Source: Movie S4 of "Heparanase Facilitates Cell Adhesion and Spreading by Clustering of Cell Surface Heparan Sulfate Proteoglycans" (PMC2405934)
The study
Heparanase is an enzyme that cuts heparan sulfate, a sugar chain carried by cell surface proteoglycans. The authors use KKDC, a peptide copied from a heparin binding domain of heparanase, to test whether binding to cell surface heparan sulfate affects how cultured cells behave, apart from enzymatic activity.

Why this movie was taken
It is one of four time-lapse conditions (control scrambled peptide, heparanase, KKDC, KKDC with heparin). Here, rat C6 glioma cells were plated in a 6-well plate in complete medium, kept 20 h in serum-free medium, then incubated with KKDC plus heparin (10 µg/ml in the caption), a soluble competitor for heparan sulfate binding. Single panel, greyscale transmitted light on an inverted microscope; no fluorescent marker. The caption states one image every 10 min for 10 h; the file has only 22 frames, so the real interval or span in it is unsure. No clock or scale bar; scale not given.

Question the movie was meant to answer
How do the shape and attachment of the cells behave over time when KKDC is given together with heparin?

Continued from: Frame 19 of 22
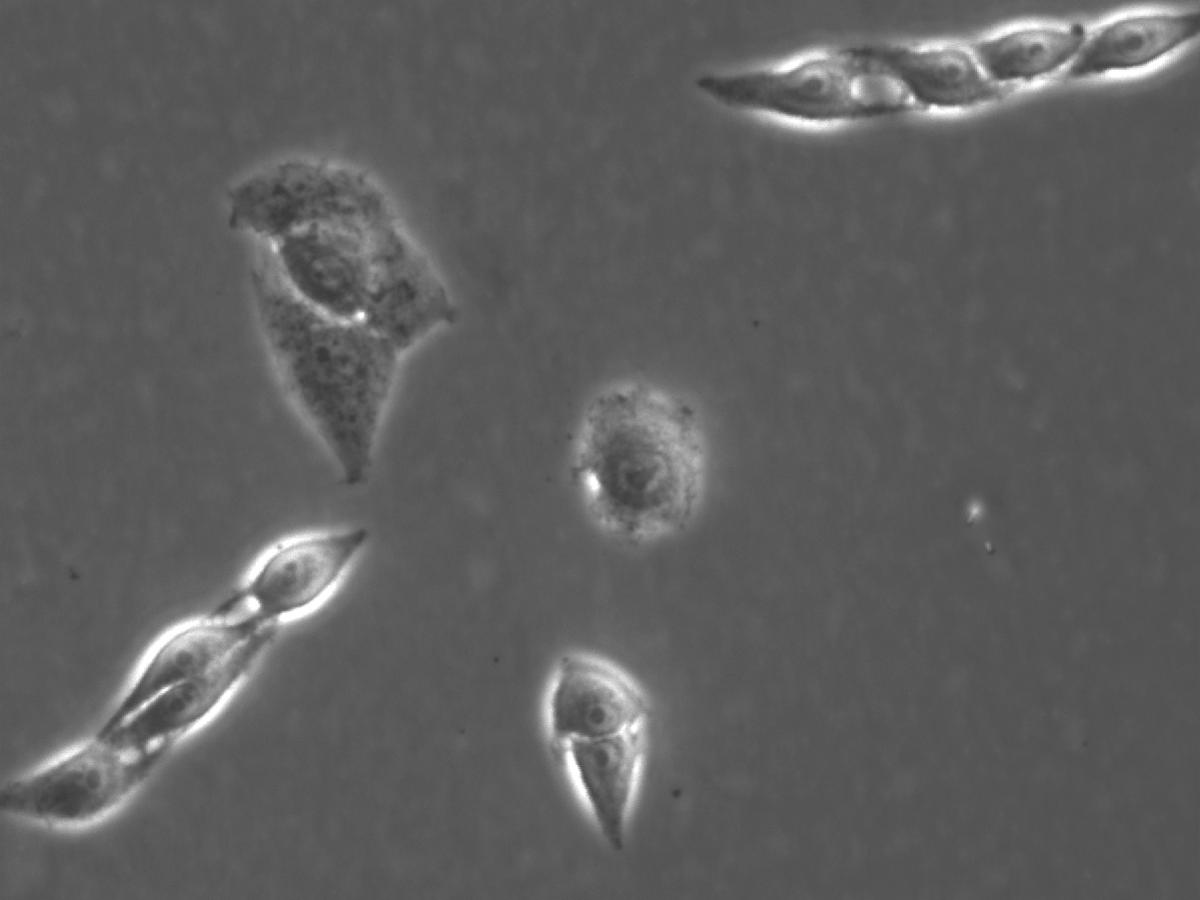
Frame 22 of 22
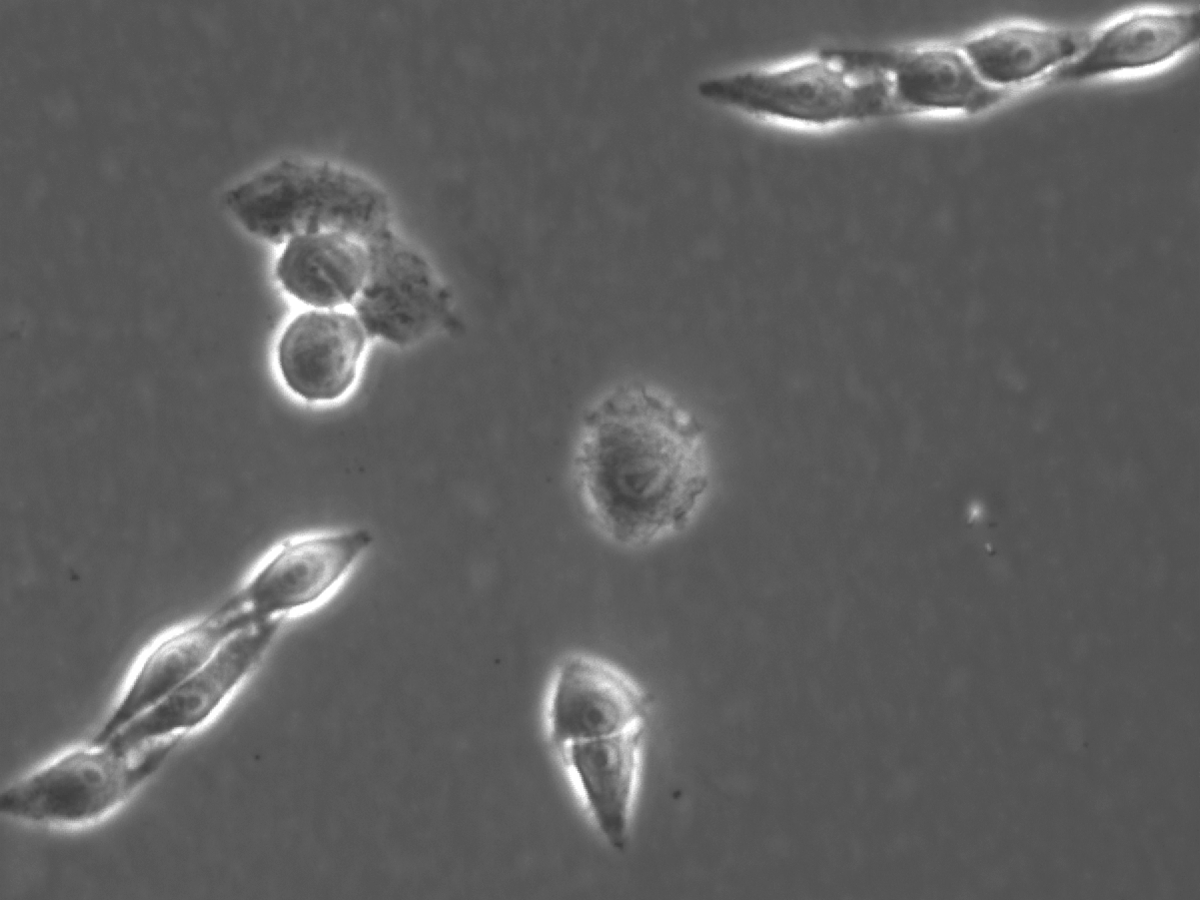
The flat cluster's lower cell rounds up, probably to enter mitosis. It is still anchored at its tapered tip while the nuclear outline and dark nucleoli, briefly clear, become hard to see. One side then gains halo, and within the last frame interval the whole cell collapses into a smooth, bright-rimmed sphere. Losing nuclear detail before rounding fits nuclear envelope breakdown, followed by adhesion release and cortical tension, but thickening could also hide the nucleus. Without a clear metaphase plate, simple detachment remains possible; in HeLa cells, interphase rounding after partial loss of adhesion looks much like mitotic rounding [PMC10165398]. The plumper cell also compacts, supporting the earlier hint that it was thickening; the line across it could be a fold. The presumed daughters stay spread, so grip is not lost generally.

In the far file, the large clear space breaks into small bright bodies, and the seam between the two cells at the far end narrows and tilts as they draw apart. In the nearer file, the slit between middle cells narrows to a seam. The lone cell loses its bright fold without clear widening over these frames. The initially thick cells end with outlines only about an eighth to a quarter larger than at the start, and the files and pair keep their halos. That is limited spreading, but it cannot be credited to heparin while the treatment itself is uncertain.

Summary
C6 cells balance integrin grip and actin-driven protrusion against cortical contraction. In other cells, clustering of the heparan sulfate proteoglycan syndecan-4 activates Rac1 and favours protrusion [PMC8268284]. Soluble heparin should keep KKDC from binding those chains. However, all 22 frames are identical to those deposited as Movie S1, the scrambled-peptide control, so the treatment of these cells is uncertain. Times are given by frame because the real interval is uncertain too.

At frame 1 a small cluster was already flat, while the files, compact pair and lone cell were mostly thick. By frame 2 the widest cluster cell had rounded. By frames 4–5 it had become two cells, probably by mitosis, and these polarised and spread through frames 7–10. The file cells pulled apart, rejoined and blebbed at their junctions. One end cell flattened in frames 4–5, recoiled by frame 7, then flattened again at frame 12 and stayed flatter. The far file's free end cell kept a longer tail although its body re-thickened by frame 19. The lone cell ruffled throughout and thinned gradually, losing most of its bright halo while its outline grew about 16%. By frame 22 two cluster cells had rounded, reducing the cluster's footprint, while the presumed daughters stayed attached.

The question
In this field most cells stay attached and keep roughly their starting shapes. The files and compact pair remain tapered and haloed from frame 1 to frame 22, with outlines 12–24% larger. Strong spreading is local: the presumed daughters in frames 5–10 and one file end cell from frame 12. Rounding in frames 2–3 and 22 is probably mitotic, so it is weak evidence for lost adhesion.

The companion movies show more. Cell-covered area rises from about 13 to 16% of the field here, against 17 to 28% with heparanase and 28 to 44% with KKDC alone. Those fields start with different cells, some of which divide or enter the view, so this is a comparison of single fields, not a test. It shows a quiet field beside two active ones. It cannot show that heparin blocks KKDC, because the same file stands for the scrambled control, and one file cannot be both. Authentic footage of both conditions, and of heparin alone, is needed. Glioma adhesion also need not depend on heparan sulfate: heparin did not stop U87 glioma cells adhering to dishes coated with heparanase [PMC7879983].

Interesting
First, the first division hints at the clock. The cell is flat at frame 1, round at frame 2, two-lobed at frame 3 and two flattening cells at frame 4. With 10 min per frame all this would take at most 30 min, yet one imaging study of mammalian cells still caught them before abscission about 45 min after anaphase onset [PMC2198941]. If 22 frames fill 10 h, the interval is about 29 min, which fits better. This is an inference; original time stamps would settle it.

Second, two touching cluster cells are round together at frame 22. They may be sisters entering mitosis nearly in step, or one may be contracting with its neighbour. I am moderately confident of mitosis in the lower cell and less so in the plumper one, whose dark line could be a fold or a chromosome plate. A histone reporter and longer imaging would decide.

Third, the middle cells of the file nearest the cluster lie end to end at frame 1 but overlap side by side by frames 16–22. They seem to slide along each other, perhaps using a neighbour as a substrate when grip on plastic is weak. The rearrangement is clear; the cause is a guess. Membrane labels and cadherin blocking would test it.

